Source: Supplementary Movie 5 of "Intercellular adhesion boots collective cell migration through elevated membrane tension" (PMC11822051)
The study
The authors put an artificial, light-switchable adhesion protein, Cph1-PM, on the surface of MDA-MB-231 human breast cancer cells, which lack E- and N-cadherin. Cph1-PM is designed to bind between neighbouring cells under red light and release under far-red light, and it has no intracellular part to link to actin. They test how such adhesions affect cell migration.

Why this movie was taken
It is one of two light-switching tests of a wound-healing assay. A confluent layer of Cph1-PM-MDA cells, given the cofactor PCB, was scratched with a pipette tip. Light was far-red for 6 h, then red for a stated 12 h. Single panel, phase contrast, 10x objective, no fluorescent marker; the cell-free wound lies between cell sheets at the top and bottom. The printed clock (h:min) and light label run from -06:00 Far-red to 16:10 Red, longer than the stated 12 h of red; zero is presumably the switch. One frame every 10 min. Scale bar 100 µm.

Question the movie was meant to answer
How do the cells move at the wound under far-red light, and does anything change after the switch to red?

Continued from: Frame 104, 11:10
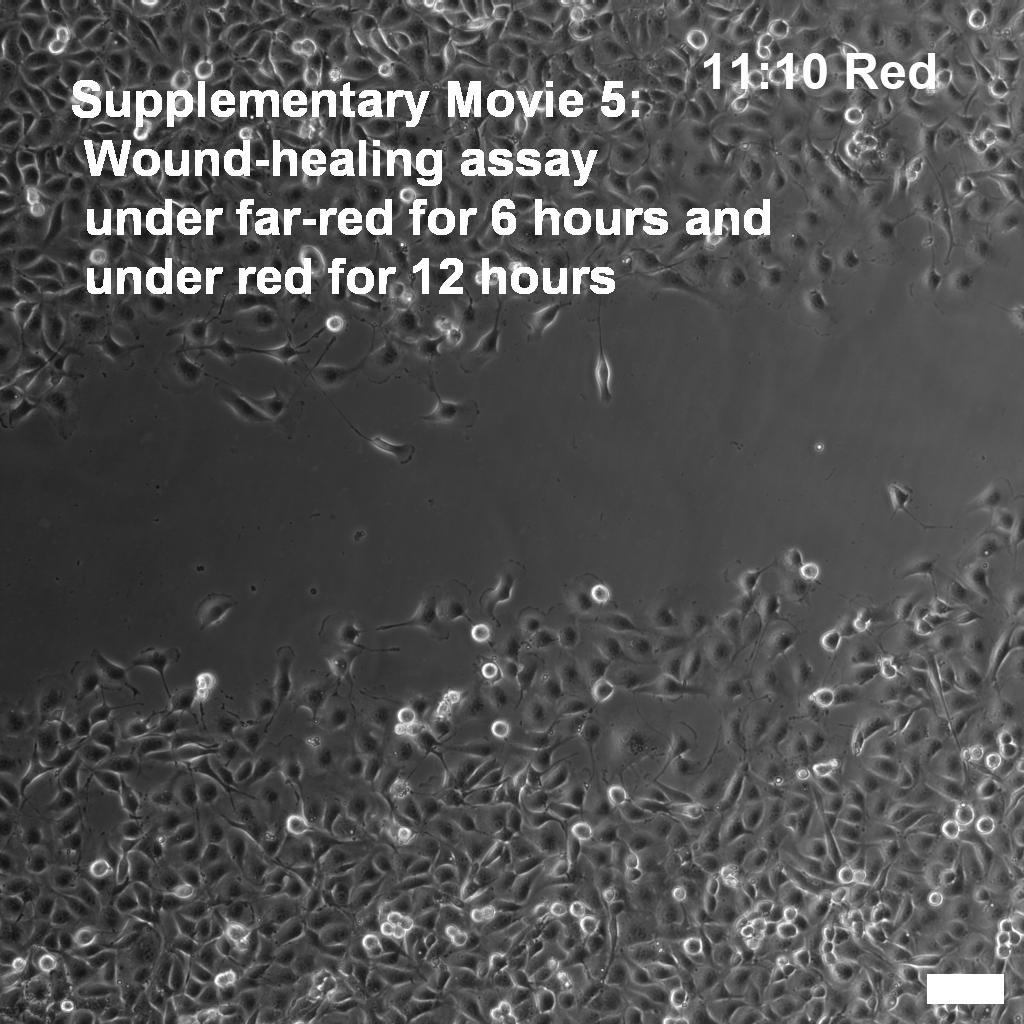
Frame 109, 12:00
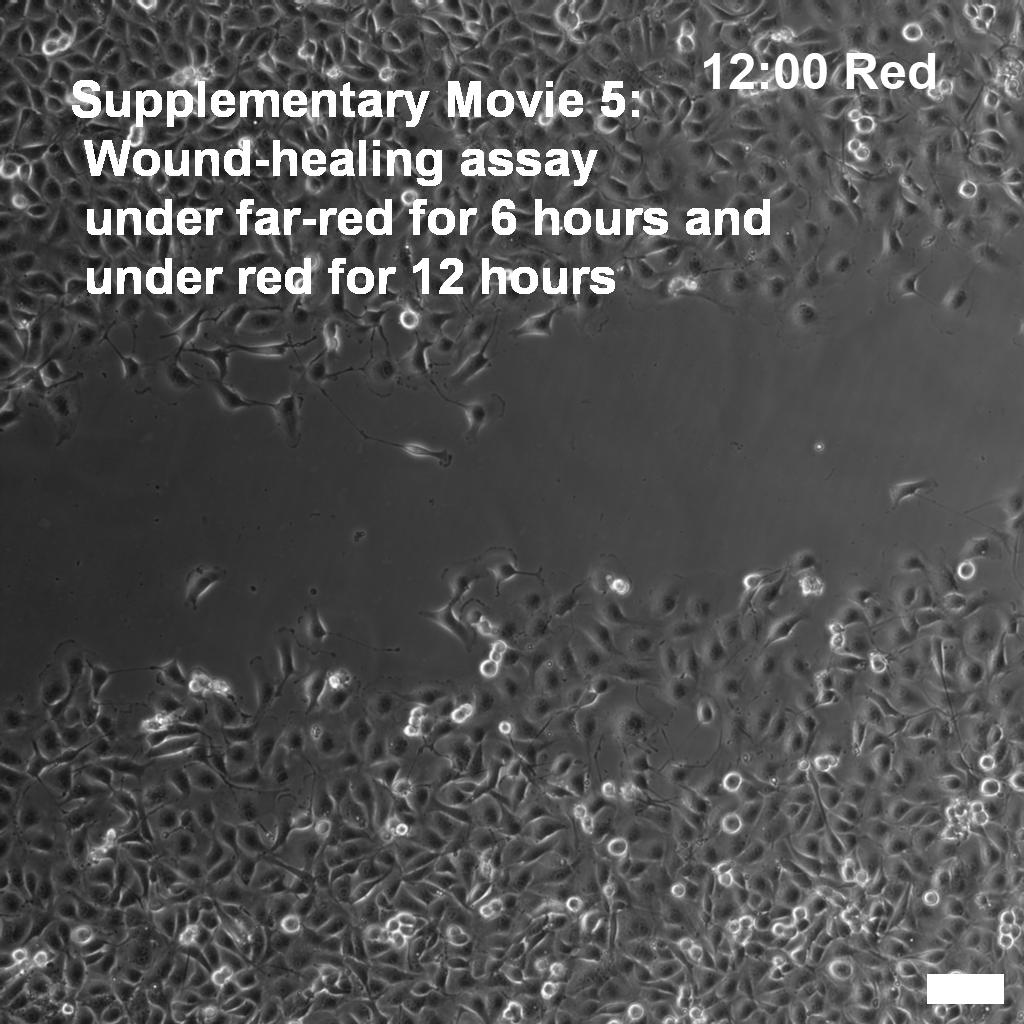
Tension stored in tethers still governs what happens when cells let go of the substrate. On the upper edge, the spindle cell far ahead of its neighbours rounded up and snapped back about 80 µm along its long thread between 11:10 and 11:20, far faster than it could crawl. It then drifted along the margin and became two-lobed by 11:50, consistent with mitosis. As its integrin grip weakened, the stretched rear probably shortened elastically. Its far end must have held firmly, through substrate, neighbour or Cph1-PM; the movie cannot say which.

Other cells still move independently. The separate lower-edge leader crawled about 35 µm farther into the wound, while the straight process left by the failed contact retracted by 11:20. Another upper-edge leader gained about 40 µm, with its thread still trailing.

The lumpy cell behind the separate leader became a touching pair by 11:30, favouring division, and several neighbouring round cells also became pairs. The lower front gained only about 0–10 µm, its slowest interval so far. This comes eleven hours after the switch; rounded edge cells or chance could contribute, so Cph1-PM slowing remains unproven.

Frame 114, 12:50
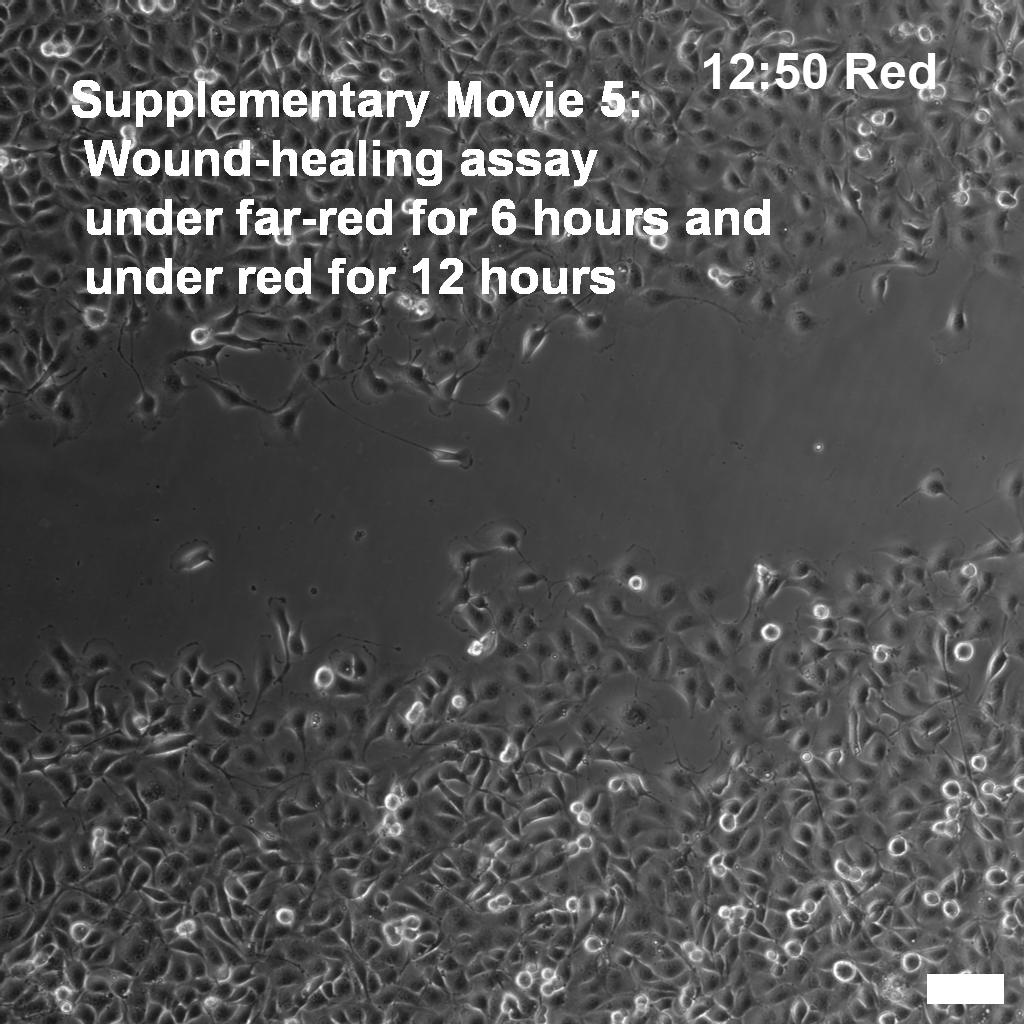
Daughters and rounded cells are regaining grip, so division now adds crawling cells to the front. Along the lower-left margin, bright rounded groups have re-spread into flat cells with fan-shaped lamellipodia, and that stretch gained roughly 15–20 µm. The central front gained about 15 µm, apart from the leader of the protruding cluster, which crawled about 40 µm. The recent pause has therefore partly lifted. Mitotic rounding may have added to it locally, but rounded edge cells had been at least as common in earlier, faster hours, so rounding alone does not explain it.

The upper spindle leader moved another 30–40 µm, and its kinked tail pulled nearly straight, now about 170–180 µm long. Its middle was probably stuck to the substrate and let go, so substrate adhesion can hold a tail without Cph1-PM. Another upper cell advanced roughly 35 µm, mostly along the wound, drawing its own tail. The separate lower leader gained about 40 µm alone.

Rounding does not always bring recoil: a spindle cell just behind the lower front rounded by 12:30 and stayed near its place, presumably under little tension. The clock passes the stated 12 h still labelled red, with no clear gain in cohesion.

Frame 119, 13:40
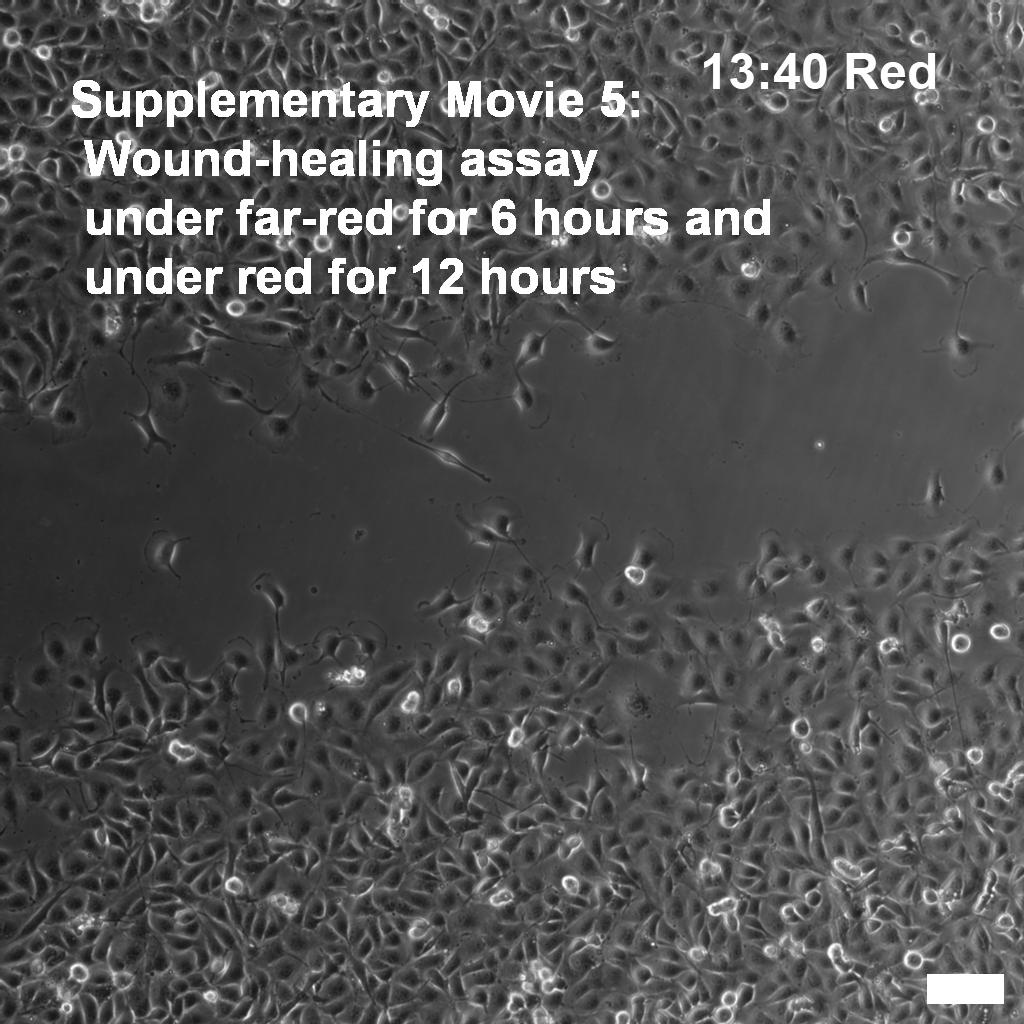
The leading cells are spreading into the wound and pulling apart from their followers, with no clear gain in cohesion under red. The front of the protruding cluster shows this best: its two foremost cells came together by 13:20 while the cells behind them shifted sideways, opening a gap now crossed only by fine threads. If Cph1-PM bonds formed there, they did not keep leaders and followers packed. Another lower-edge leader crawled about 40 µm outward on a lengthening tail.

The separate lower cell became a crescent-shaped crawler and moved about 30 µm, mostly along the wound. The upper spindle cell's body barely advanced; its rear near the body thickened, but its fine thread, now nearly 200 µm long, still runs back to the upper margin, so this tether and its anchorage continue to hold.

Parts of the lower front gained roughly 20–30 µm, arguing against a lasting slowdown. One spindle cell rounded by 13:10 and became two-lobed by 13:40, consistent with division. A rounded edge cell turned lumpy, then broke into a row of bright blebs, through death or blebbing around division.

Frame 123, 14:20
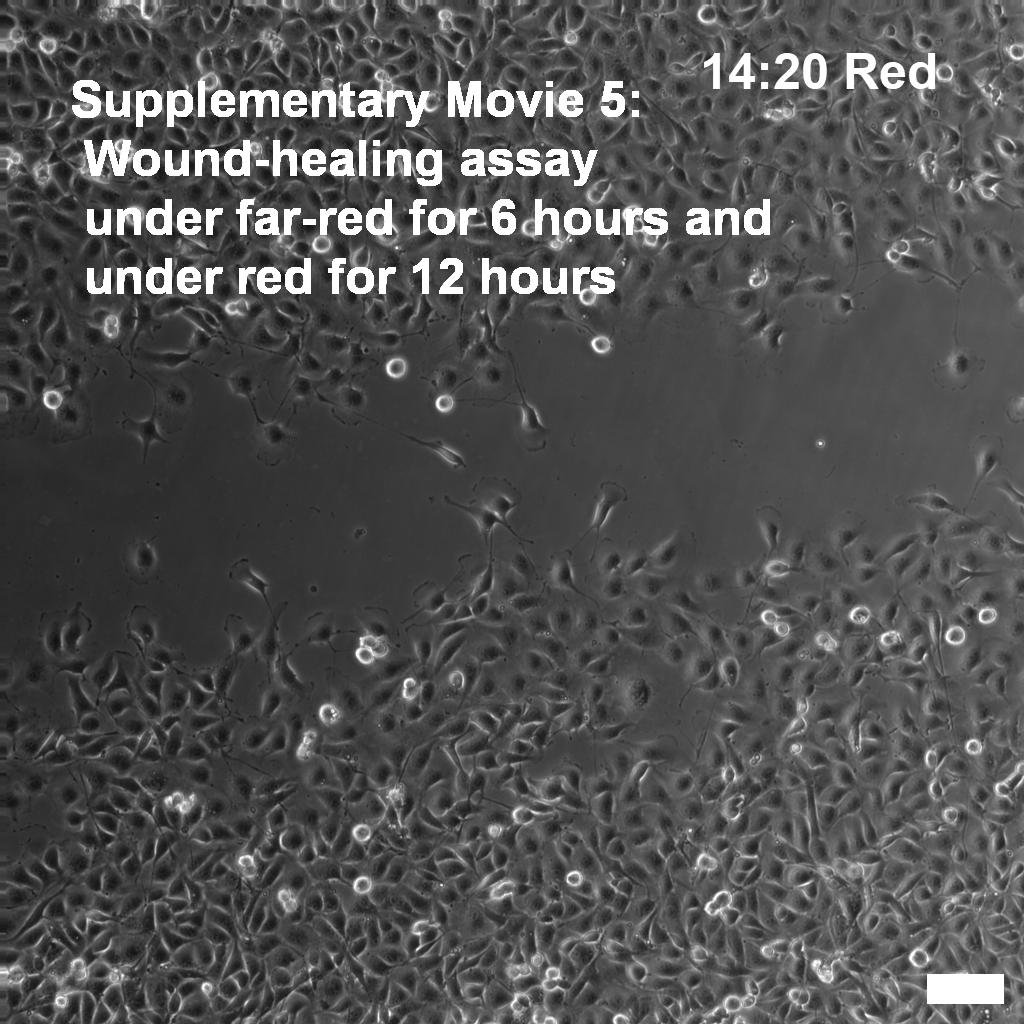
Rounding cells again reveal tension stored in their tails. Just behind the lower front, a rounded cell with a fine thread snapped about 40 µm back along it, deeper into the sheet, between 13:50 and 14:00, then became two-lobed by 14:10, consistent with division. An upper-edge teardrop rounded by 14:20 and recoiled roughly 30 µm toward the margin. Two other upper cells rounded nearly in place, so recoil probably depends on how stretched and anchored each rear was.

Cells still gripping the substrate kept leaving under red: one lower-edge leader crawled about 55–65 µm into the wound, drawing out a tail, and the separate cell moved about 30 µm along the gap. Followers now approach the foremost pair of the protruding cluster, but fine threads still bridge the space. Cph1-PM could hold those threads, but nothing shows that it does.

The edge cell that had broken into blebs is now a cluster of smooth, round lobes, which fits blebbing around division better than death. The lower front gained about 15–25 µm, without clear slowing or cohesion.

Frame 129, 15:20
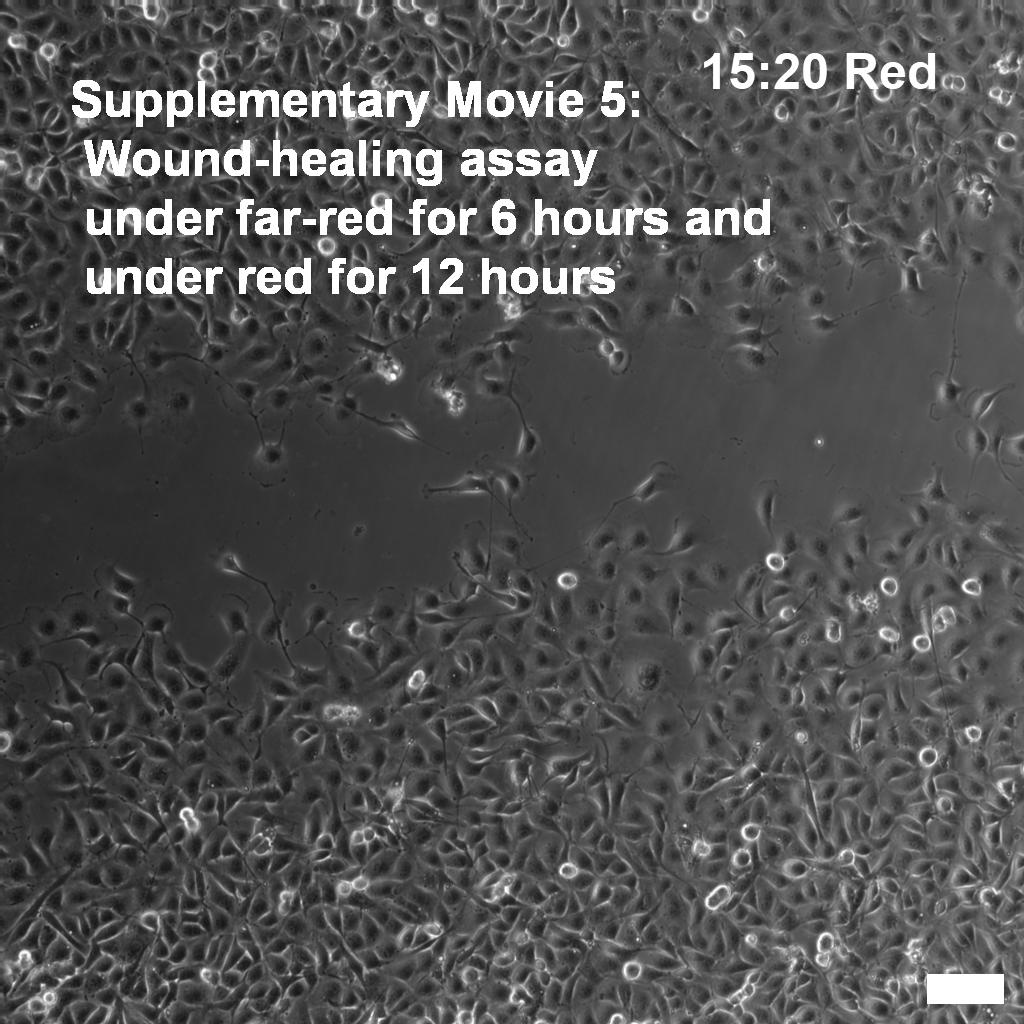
Individual cells under red now reverse as well as advance, so the lead position is temporary. The separate lower cell crawled back about 50 µm and met an edge cell spreading outward. The upper spindle cell slid about 65 µm back along its tail, mostly after 14:40, still spread and leaving a thin process on the wound side. That slow return suggests switched polarity or gradual rear shortening, unlike the fast recoil of rounded cells; Cph1-PM may have held its rear.

Other leaders still advanced: one lower-edge cell moved about 60 µm while its tail slid after it. Toward one end of the wound, leaders from opposite sheets now lie close together and appear to touch.

The lobed edge cluster mostly flattened by 15:20, with one rounded lobe left, again favouring blebbing around division. One upper rounded cell paired by 14:50. Two others stayed round until 15:00, then turned lumpy, through death or blebbing division. The lower front gained about 10–25 µm, without clear new cohesion.

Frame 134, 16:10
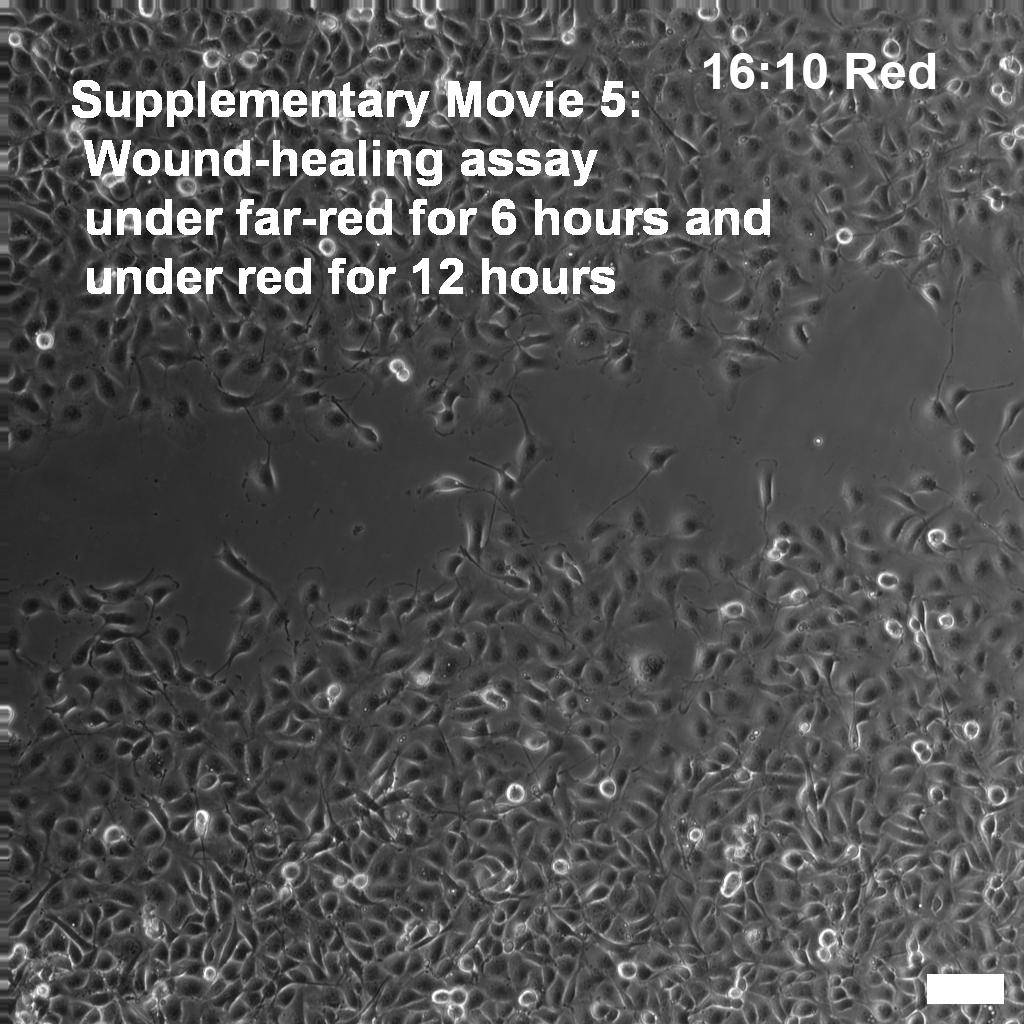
The last interval brings leaders from opposite sheets together, but still as loosely linked individuals rather than a sealed front. The foremost cell of the protruding cluster now appears to touch a tailed leader from the upper sheet, from about 15:40, while followers catch up by about 40 µm. Another lower leader crawled about 40 µm on a tail lengthened to roughly 110 µm. By contrast, the upper spindle cell slid a further 45 µm or so back to its margin, showing again that advance is reversible.

Division continues: a round lower-edge cell turned lumpy by 15:40, then pair-like. Of the two lumpy upper cells, one now occupies the place of a smooth two-lobed body and the other is flattening, so death looks less likely.

The wound has narrowed from roughly 1 mm to about 150–280 µm, bridged in places by leaders but still open. Across 16 h of red, the lower front kept advancing at about 20 µm/h, close to its far-red pace, with no abrupt change in speed or cohesion after the switch. Cph1-PM may hold some contacts, but this movie alone cannot distinguish them from ordinary tethers or exclude subtle slowing.

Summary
These cadherin-deficient cells invade mainly by integrin-anchored crawling behind flat lamellipodia. Crowding and contact inhibition probably point them into the wound. Cph1-PM should add a red-light contact between neighbours, without an actin link to pass on contractile force, but it cannot be seen in phase contrast.

Under far-red, compact margins at -06:00 became ragged. The lower front advanced at about 16–25 µm/h and the visible end of the upper front at about 30, with a leader trailing a thin tail by -00:20. Nothing visible changed at the switch, and that first thread broke between 00:10 and 00:20. Under red, leaders formed temporary strands (03:30) and files (06:40), stretched or broke their links (11:10), and sometimes reversed (15:20). Many edge cells rounded and divided, and some were pulled back along their tails, notably from 03:50 and at 11:10–11:20. The lower front averaged about 20 µm/h, nearly paused at 11:10–12:00, then resumed. By 16:10 the gap had narrowed from roughly 1 mm to 150–280 µm, with opposing leaders apparently touching but the wound still open.

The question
The movie shows no clear response to the switch. Under far-red, both sheets moved in as broadly continuous but loosening fronts (-06:00 to -00:20). After it, cells kept leading, trailing tails and separating (02:10, 07:40, 12:00, 16:10). The lower front ran at about 22–24 µm/h before and 20 after, and was no slower in the first three hours of red. One end of the upper sheet did slow, from over 30 µm/h to about 9, but only after some six hours of red, so it does not look like a direct effect of the switch. The authors' supplementary text likewise reports no significant rate change for this movie, and a decrease when red was followed by far-red. In that reverse-order movie, tethered leaders also appear during the red phase, so tails are not specific to either light. In their continuous-light movie the red sheet stays compact while the far-red one scatters, but at visibly different densities. Possibly a front already loosened under far-red offers too few contacts to regain cohesion; that is a guess. A contact marker and a PCB-free control would be needed to test Cph1-PM's role.

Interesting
1. Rounding cells recoil along their tails: about 80 µm in 10 minutes at 11:10–11:20, and probably about 120 µm in 30 minutes after 03:50. Stored tension probably acts once integrin grip weakens; in other cells CDK1 dismantles focal adhesions at mitotic entry (PMC9106588). I am confident of the recoil, less so of its cause. Laser-cut tails before rounding, and image paxillin and membrane in both light states.

2. A very large, flat cell with a granular centre can be followed from -04:30 to 16:10. It advanced at roughly 13 µm/h, so the front drew away from it. It may be a polyploid giant cancer cell that still migrates; its ploidy is a guess. Track it with a nuclear label and measure DNA content.

3. Rounded cells that break into blebbing clusters look as if they are dying, yet several, such as those seen from 05:10, 08:50 and 13:40, flattened again within one to two hours, at least one as two clear daughters. Blebbing around division probably explains these; I am moderately sure. A nuclear label with a caspase reporter would separate division from death.

